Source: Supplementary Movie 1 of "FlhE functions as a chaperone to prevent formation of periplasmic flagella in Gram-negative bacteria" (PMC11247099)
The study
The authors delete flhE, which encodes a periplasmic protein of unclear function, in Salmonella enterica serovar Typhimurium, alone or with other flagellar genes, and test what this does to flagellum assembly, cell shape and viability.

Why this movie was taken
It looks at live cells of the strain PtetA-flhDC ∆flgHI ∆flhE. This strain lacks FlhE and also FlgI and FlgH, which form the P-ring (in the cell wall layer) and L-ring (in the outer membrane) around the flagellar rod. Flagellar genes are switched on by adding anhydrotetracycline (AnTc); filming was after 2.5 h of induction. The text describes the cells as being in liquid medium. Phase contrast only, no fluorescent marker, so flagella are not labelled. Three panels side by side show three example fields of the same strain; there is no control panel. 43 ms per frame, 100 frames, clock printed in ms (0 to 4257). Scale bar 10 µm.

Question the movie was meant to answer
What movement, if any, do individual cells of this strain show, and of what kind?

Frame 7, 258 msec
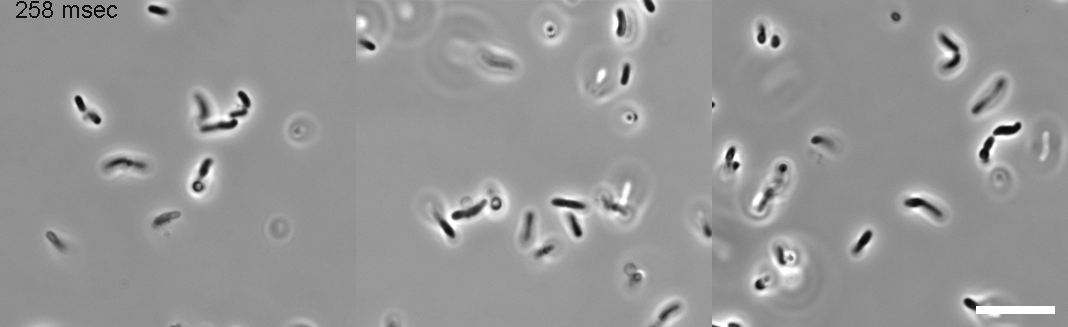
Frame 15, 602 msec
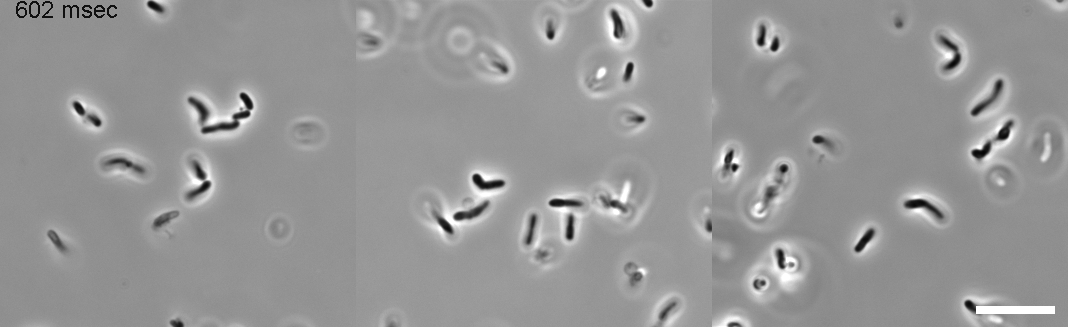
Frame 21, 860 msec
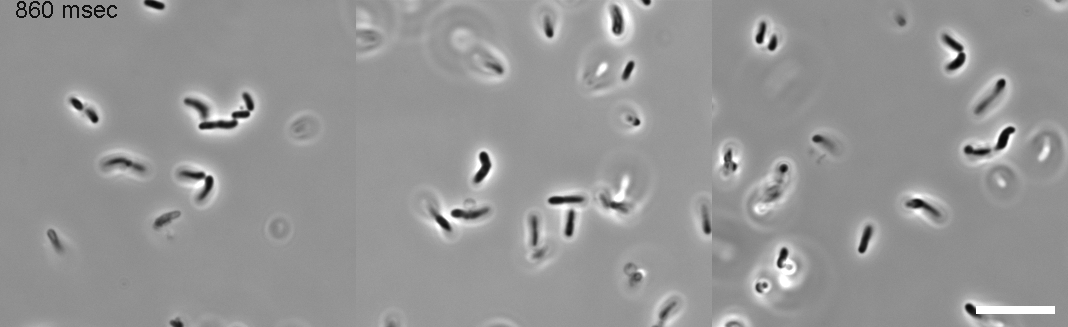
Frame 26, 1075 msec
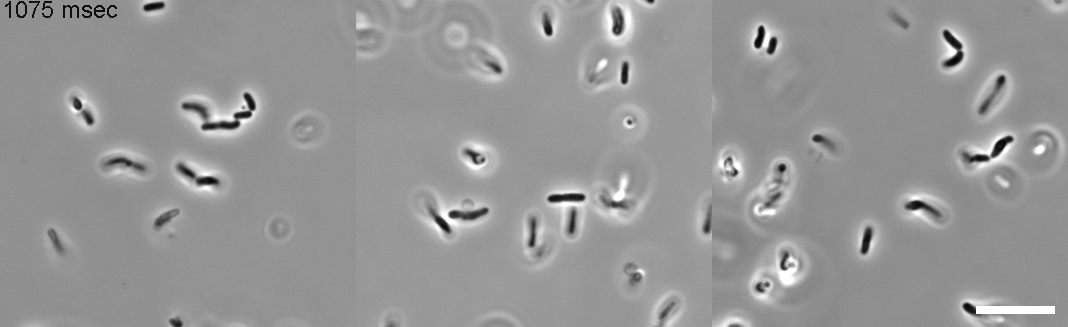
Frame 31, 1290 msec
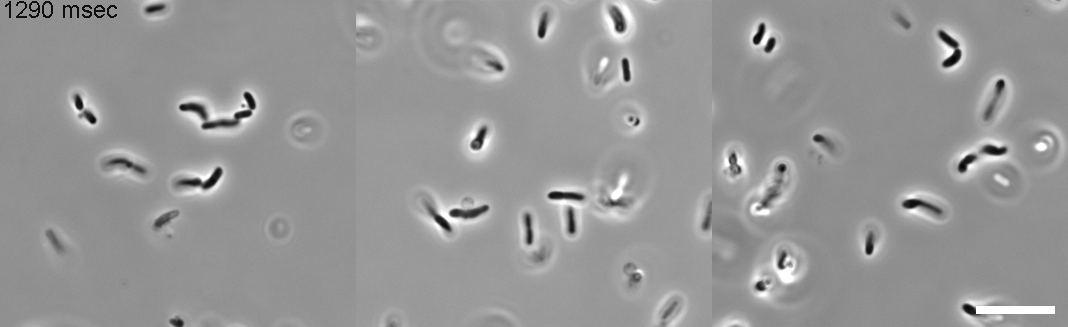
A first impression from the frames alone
Advance per visible body turn is about one body length, too much for the slow roll itself to be the propeller. Seen: the kinked cell travels at about 9 µm/s with about two visible turns per second, so 4-5 µm per turn; the right-field pair advances about 4 µm per turn. Established: a rigid corkscrew in water slips strongly and gains only a small fraction of its pitch per turn, and E. coli swimming with external filaments rolls its body at roughly 20 Hz. Inference: the visible roll is probably not the thrust source. Thrust may come from something turning faster (external filaments, or a flagellar wave travelling under the envelope), with the bulky bent body counter-rolling slowly. Alternatively the true roll is near 23 Hz and is aliased by the 43 ms frame interval to an apparent 2 Hz. The fairly sharp poses argue against aliasing only if the exposure was long enough to smear a fast roll, and exposure is not given. This weakens the earlier idea that the rotating bent body could push itself.

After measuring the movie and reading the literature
Bent bacteria advance too far per turn
Two of two bent Salmonella bodies measured moved about 3.4-4.8 micrometres per visible turn, farther than a stiff body of their size should gain by screwing through water, so something unseen is probably pushing them; what it is was not tested.

The decisive tests are missing: no fast imaging, no labelled filaments on the moving cells, no control strain, no near-wall calculation. What follows rests on two bodies in one movie.

This mutant builds flagellar filaments inside its envelope and becomes bent. The paper shows a few cells turning and likens the motion to Leptospira. Could the slow visible turning drive them?

Seen: in 2 of 2 travelling bodies measured, the advance per turn is large. The middle cell (frames 19-64) moves at 8.8 um/s and turns at about 1.84 Hz, 4.8 um per turn for a 4.4 um body. The joined pair advances 3.4-4.1 um per turn, half its length, as its rate rises from 0.86 to 1.33 Hz. The third featured cell gave no usable rate. The middle cell does not roll about its length: it spins end over end about the bisector of its V, which is near the travel direction in 5 of 7 poses and oblique in 2. Counting its turns relies on the arms swapping sides between face-on poses; the autocorrelation does not confirm this independently. If wrong, the advance halves to 2.4 um.

Computed: rigid chiral bodies of these sizes gained at most 0.6-0.7 um (single) and 1.5-1.6 um (pair) per turn. A deliberately generous limit gives 1.65 and 2.94 um. The middle cell clears it about threefold, or 1.5-fold in the cautious reading; the pair only narrowly. So the case is good for the middle cell and moderate for the pair.

Inferred: the middle cell keeps its shape, and a rigid object in free liquid cannot spin unless something else pushes the water the other way. Aliasing is unlikely (about 2% by a rough chance estimate) but not excluded, since I found no exposure time.

Untested: what pushes. External filaments are the ordinary candidate, because the paper's own labelling shows them on this background, although on other cells. Hidden waves from periplasmic filaments remain possible and nothing here can tell them apart.

That flagella rather than body turning supply most thrust is known, for example in Helicobacter, and distance per body turn is an established measure in Salmonella. New here is only the measurement on two cells of this mutant and the comparison with a rigid-body limit. It is a modest caution about reading the visible turning as propulsion, and it says nothing about how common such cells are.

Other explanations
1. Unresolved waves from periplasmic filaments under the envelope: about 15%. For: periplasmic filaments are shown by STED (Fig. 4c) and the authors ascribe the moving cells to them. Against: no such wave is resolved in this movie, which could not resolve a small fast one anyway.
2. The rotating bent body itself is the propeller: about 8%. For: the pair travels along its axis and looks helical; a drag ratio of 3 (little slip, gel or wall grip) would allow its advance. Against: the middle cell needs more than 5, or about 3 if its turns are full turns; cells are said to be in liquid.
3. Aliasing of a 21-25 Hz turn: about 7%. For: exposure is not in the Methods passages read; a short exposure could freeze it. Against: both rates within 2 Hz of the camera rate is about 2% by chance, a rough figure because slow-looking bodies were the ones chosen; about 5,100 pN nm would be needed. Edge sharpness (58-91 against 44-49 at two slow neighbours) is weak support because neighbours differ in focus.
4. Rolling or cartwheeling on glass, or flow: about 5%. Spin axis lies near travel in 5 of 7 poses of the middle cell, the opposite of rolling; 2 of 7 are oblique. Pair heads along its axis.

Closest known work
Nearest in principle: PMC10058440 (opened), Helicobacter review: distance per body revolution compared across species; a helical body adds at most 15% to swimming. Same idea (flagella, not body turning, give most thrust); different species, external flagella known.
PMC11247099 (source, opened): same cells, reports turning and the Leptospira likeness; no advance-per-turn argument found.
PMC6126814 (opened): distance per body rotation in Salmonella with normal envelopes and varied hook length; absolute values not in passages read.
PMC7434897 (opened): Leptospira about 20 um/s, body rotation above 100 Hz, helix pitch 0.7 um, hence about 0.2 um per turn or less (my division; its bodies are thinner and its pitch smaller, so this is not a like-for-like test).
PMC7522084, PMC9694957: search results only, not opened.
LEFT AS NEW: the measured advance per turn of two bent cells of this mutant and the comparison with a rigid-body limit.

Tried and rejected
Tracking outside frames 19-64 (contaminated). First hydrodynamic script failed on a straight rod, fixed in a check. Solver checks: zero propulsion for a rod; thin helix 0.33 um per turn against 0.24-0.43 from resistive-force theory; rod rotational drag 24% low. Left cell's spectra: no dominant rate, not used. Four of six sharpness readings of neighbours (two of three sites) missed a cell and were ignored. Ambiguous patch shifts were not used as evidence. The Leptospira division is kept only as context.

